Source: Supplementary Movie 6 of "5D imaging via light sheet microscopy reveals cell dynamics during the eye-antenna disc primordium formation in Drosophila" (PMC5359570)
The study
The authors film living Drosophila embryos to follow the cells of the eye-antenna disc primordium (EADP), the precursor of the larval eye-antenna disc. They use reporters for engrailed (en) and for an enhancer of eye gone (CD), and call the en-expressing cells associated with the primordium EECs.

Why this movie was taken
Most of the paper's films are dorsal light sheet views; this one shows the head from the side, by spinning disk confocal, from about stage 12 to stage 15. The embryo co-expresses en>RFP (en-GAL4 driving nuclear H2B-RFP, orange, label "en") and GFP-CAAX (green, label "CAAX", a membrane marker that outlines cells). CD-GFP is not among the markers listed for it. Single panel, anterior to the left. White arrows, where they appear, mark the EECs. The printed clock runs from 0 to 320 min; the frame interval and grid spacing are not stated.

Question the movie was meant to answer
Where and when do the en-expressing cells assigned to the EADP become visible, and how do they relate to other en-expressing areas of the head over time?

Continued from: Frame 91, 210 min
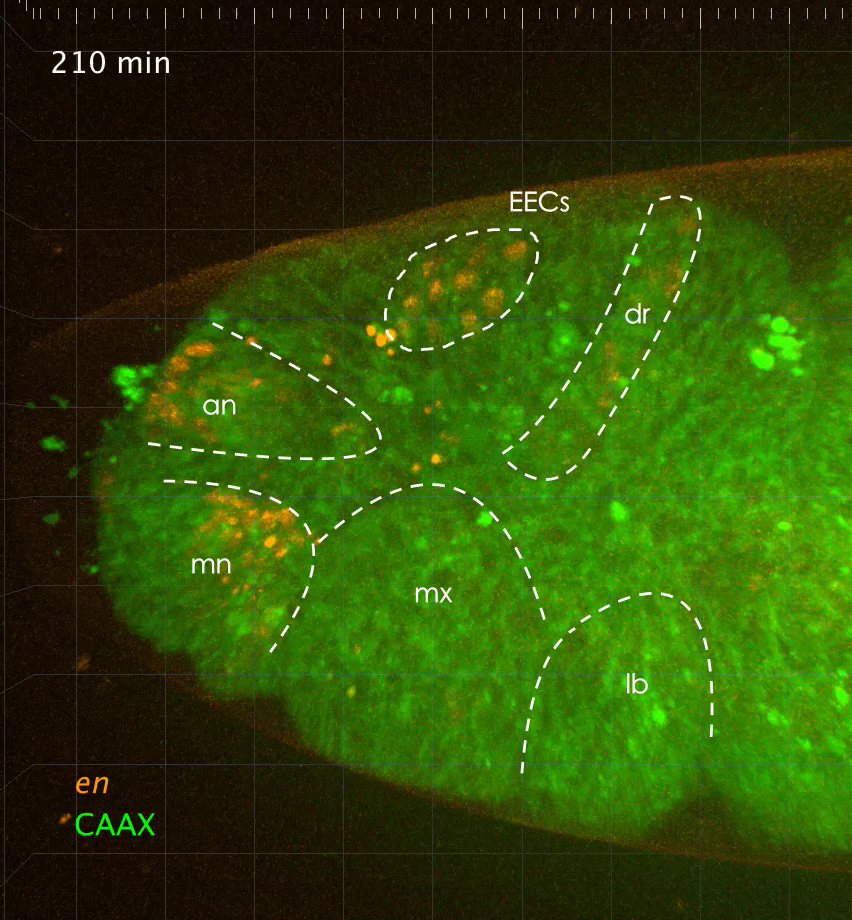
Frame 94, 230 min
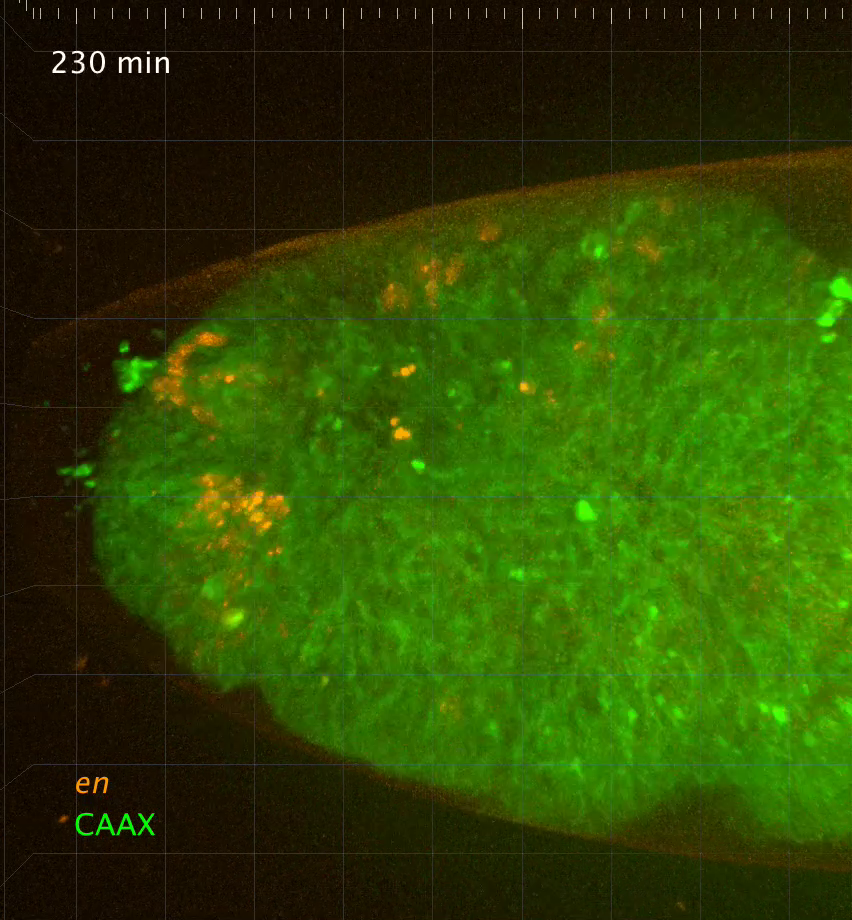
The dorsal ridge is now following the EECs, so the earlier impression that they were leaving it behind holds only for the previous interval. Both en groups shift forward and dorsally while the gap between them stays about the same. From other work, the ridge's two sides move dorsally and forward to form the dorsal fold, which probably drives this. The mandibular en domain shifts dorsally much less, so whole-embryo rolling is unlikely to be the full explanation.

About half as many EEC nuclei stand out, mostly after 220 min, and the lower ones are missing from the patch. They have probably sunk or turned out of view near the dorsal margin, as loss of H2B-RFP would be unusually fast.

Involution continues: the antennal domain edges back into a tighter crescent as the mandibular-maxillary groove moves forward. The bright RFP bodies have left the EECs' front edge and dispersed ventrally, again favouring macrophages over recruited en cells.

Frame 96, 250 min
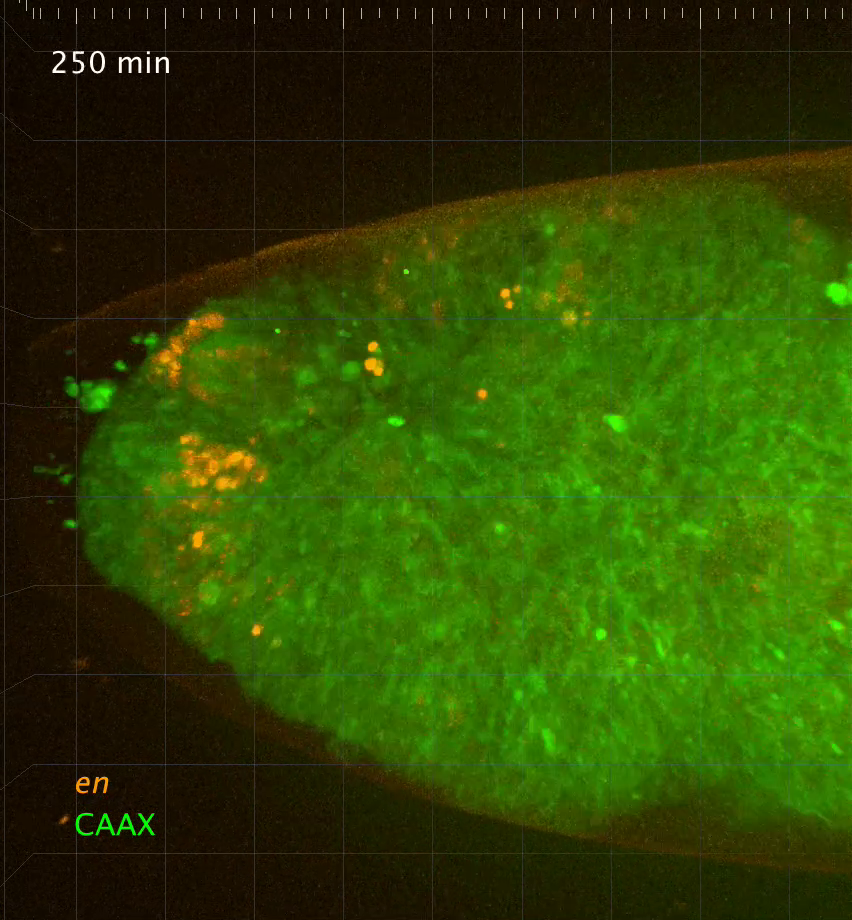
The gnathal segments and dorsal ridge keep moving forward and dorsally as the head involutes. The gnathal front now protrudes further, and the mandibular en domain travels with it, narrowing the unlabelled gap to the antennal domain. The ridge stripe advances more than the EECs, so it is beginning to catch up with them, as expected if the ridge is building the dorsal fold.

The EECs stay ahead of the ridge. About as many nuclei can be picked out as at 230 min, six or seven, but they are more spread out and each is dimmer, most clearly after 240 min. H2B-RFP is stable, so a change in viewing depth or orientation near the dorsal margin is more likely than en being switched off.

Because the mandibular domain now shifts dorsally about as far as the ridge, I give rolling more weight than at 230 min.

One group of bright RFP bodies moves dorsally into the gap between EECs and ridge. These bodies are rounder and far brighter than EEC nuclei, so they are probably cargo in macrophages, not a cellular bridge.

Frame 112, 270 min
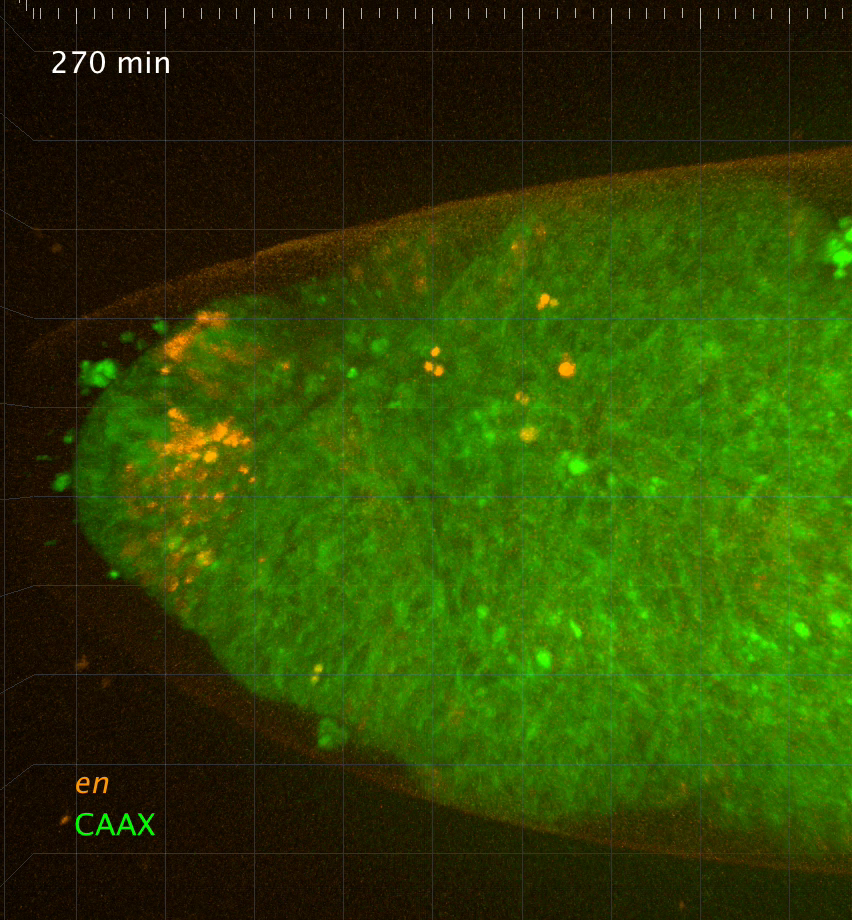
The dorsal ridge is still closing on the EECs, but the two remain distinct en groups. The ridge's short en stripe advances forward and dorsally, while the EECs move forward only a little, so the gap between them narrows. The authors' 260 min outlines place them side by side, with no continuous en>RFP bridge. This fits the ridge advancing as it builds the dorsal fold, rather than recruiting cells into the EECs. About six dim EEC nuclei can still be picked out near the dorsal margin, so the group is intact as the ridge approaches.

The mandibular domain shifts dorsally toward the nearly stationary antennal crescent, and a sharper oblique furrow now divides antennal from maxillary tissue. This uneven motion points to involution more than whole-embryo rolling. Behind that furrow a faint broken line of en signal appears within the maxillary lobe, possibly its own posterior stripe as reporter builds up.

Some bright RFP bodies travel backward against the advancing ridge, mostly after 260 min, further favouring macrophage-borne debris.

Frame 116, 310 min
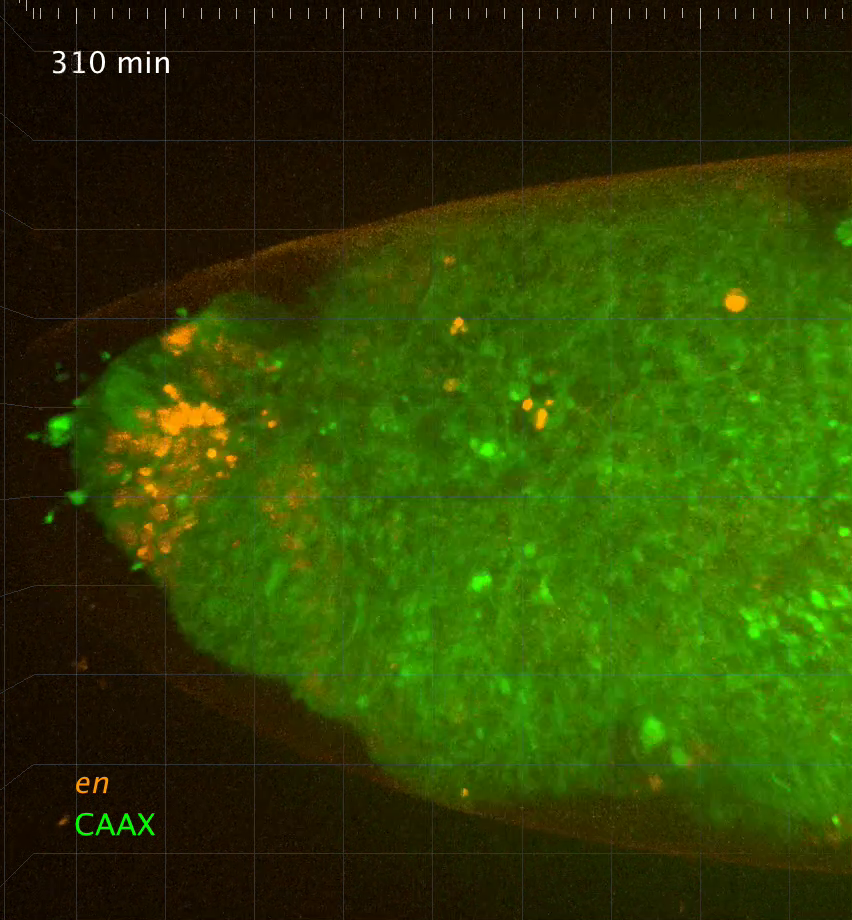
The dorsal ridge is now overtaking the EECs, and the two can no longer be told apart as groups. The EEC nuclei thin out from about six at 270 min to four at 280 and two or three at 290; by 310 min only a faint smear is left there. The one sharp spot still visible continues the ridge's own en stripe, which has advanced to where the EECs stood. Because H2B-RFP is stable, the EECs are probably being carried beneath the forming dorsal fold rather than shutting off en. The authors' dorsal light sheet film of another embryo supports this: there the ridge starts to overrun the EECs and all have invaginated 24 min later. Rolling or focal depth could still add to the loss here.

The gnathal lobes continue involution. The mandibular domain packs into a brighter, tighter cluster, closing on an antennal domain that has contracted. Behind the mandible, the maxillary en signal strengthens steadily from 280 min into a dorsoventral line of nuclei, moving forward and ventrally with its lobe. Its shape and position fit the maxillary posterior compartment, revealed late by reporter accumulation or rotation into view.

One large RFP body moves rapidly backward until 290 min, then slows, again fitting a macrophage.

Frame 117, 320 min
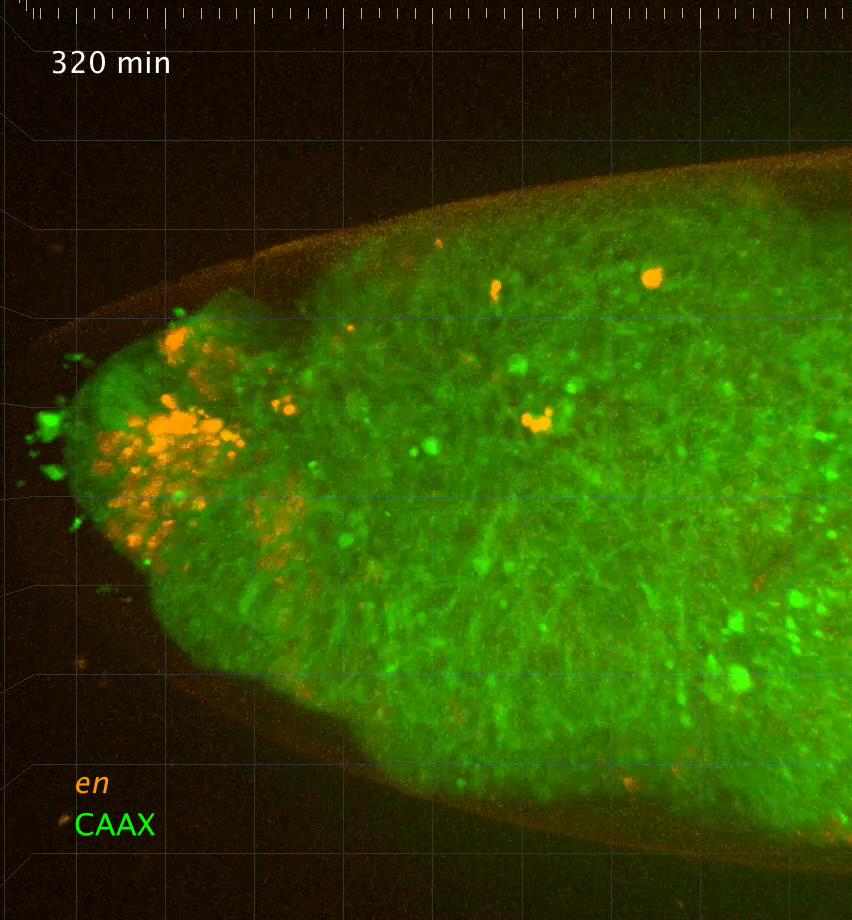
The gnathal lobes are still moving forward in the last step of involution seen here. Their front and ventral margins advance slightly, the mandibular en cluster shifts forward and a little ventrally, and the probably maxillary stripe keeps pace behind it. The unlabelled gap between the two persists, so these domains are moving together rather than mixing. Dorsally, the cleft between head and ridge narrows a little, consistent with continued dorsal fold closure.

The EECs remain unresolved; only one or two dim spots lie near their last position. The faint, diffuse en group at the back of the dorsal head is the rear of the antennal domain, which it has adjoined throughout the preceding hour, not EECs returning. CAAX and RFP both brighten by a tenth or more at this step, probably from imaging or depth, so clearer en signal need not mean more en. The film shows EECs as a group separate from the other en domains until about 270 min, but not their final position.

The large RFP body has reversed and now moves rapidly forward, while three smaller bodies gather into one cluster. Surrounding tissue does not follow either movement, again favouring debris carried by wandering macrophages.

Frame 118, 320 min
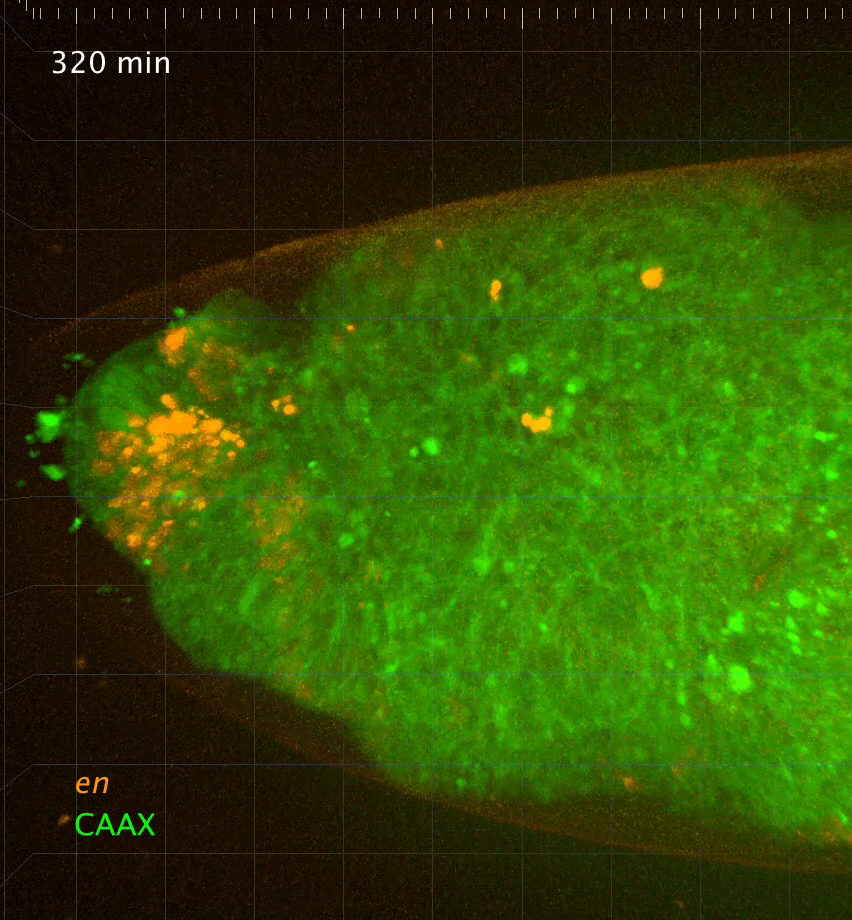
The embryo shows no further development here: the clock stays at 320 min, and the antennal, mandibular and probably maxillary en domains, the gnathal margin and the cleft in front of the dorsal ridge all hold their positions. Even the RFP-filled bodies, which had been travelling faster than any tissue and are probably macrophage cargo, have not moved. The film is therefore almost certainly holding its last time point, so this stillness is not evidence that involution or dorsal fold closure has finished.

The final state leaves the earlier conclusion unchanged. The EECs first appear as a separate en group in front of the dorsal ridge and remain distinct from the antennal, mandibular and ridge domains until about 270 min. The faint en group at the back of the dorsal head belongs to the antennal domain, so where the EECs end up is not seen in this view; they are most likely beneath the dorsal fold.

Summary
The head's segments and dorsal ectoderm are reshaped together by involution: gnathal tissue advances, the dorsal anterior head withdraws, and the dorsal ridge moves dorsally and forward, probably building the dorsal fold. At 0 min the head is broad and no en>RFP nuclei are convincing. From 10 to 60 min the ridge and gnathal segments close up against the dorsal head, partly confounded by probable embryo rolling. By 90 min antennal, mandibular and EEC domains are visible while the ventral notch deepens. From 130 to 190 min the antennal domain draws back and the mandibular domain advances beneath it. The EECs move forward and dorsally between 160 and 210 min, as a ridge stripe emerges behind them. The ridge then follows and narrows the gap until about 270 min. The EEC nuclei thin out from about six at 270 min to two or three at 290, and none is sharp by 310 min. By 320 min the mandibular cluster is compact and bright near the antennal domain, with a weaker, probably maxillary, stripe behind it.

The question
The movie answers this partly. The EECs are first assigned by the authors' arrows at 50 min, in front of the dorsal ridge, and form a recognisable patch by 80–90 min. This dates reporter visibility, not the onset of en expression. The 90 and 190 min frames show unlabelled tissue separating them from the antennal and mandibular domains; the ridge stripe, faint at 160–190 and clear by 210 min, lies behind them. They dim at 250 min but stay separate until about 270 min, with no visible en cell stream joining them. This bears on whether the disc collects cells from several segments or starts from one, which is still argued (PMC9836018), but it cannot exclude joining before 50 min or by en-negative cells. Their lineage and final position are not seen in this view, and EADP identity rests on the authors' annotation because CD-GFP is absent; in their dorsal film of another embryo the EECs come to express CD.

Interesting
Bright RFP bodies detach from en domains, cross the head and reverse direction independently of the tissue (100–320 min). They are probably debris from dying en cells inside macrophages; I am fairly confident. A macrophage marker with a caspase reporter, or embryos lacking apoptosis, would test this.

The en domains become visible in sequence: antennal, mandibular and EEC by 90 min, ridge from about 160–210 min, probable maxillary stripe faintly at 270 and clearly from 280 min. This could reflect differing GAL4 strength or viewing depth, or genuinely staggered expression; I favour the former, with low confidence for the ridge. Live en transcription imaging, or En antibody staining of staged embryos, would separate these.

The EECs advance before the ridge, which then catches them, and their nuclei disappear as it arrives. The ridge probably covers them beneath the dorsal fold: in the authors' dorsal film it starts to overrun the EECs and all have invaginated 24 min later. Confidence is fairly high that they go inside, lower that the ridge itself pushes them. Photoconverting EECs in this lateral view would confirm their fate; ablating the ridge would test whether it moves them.

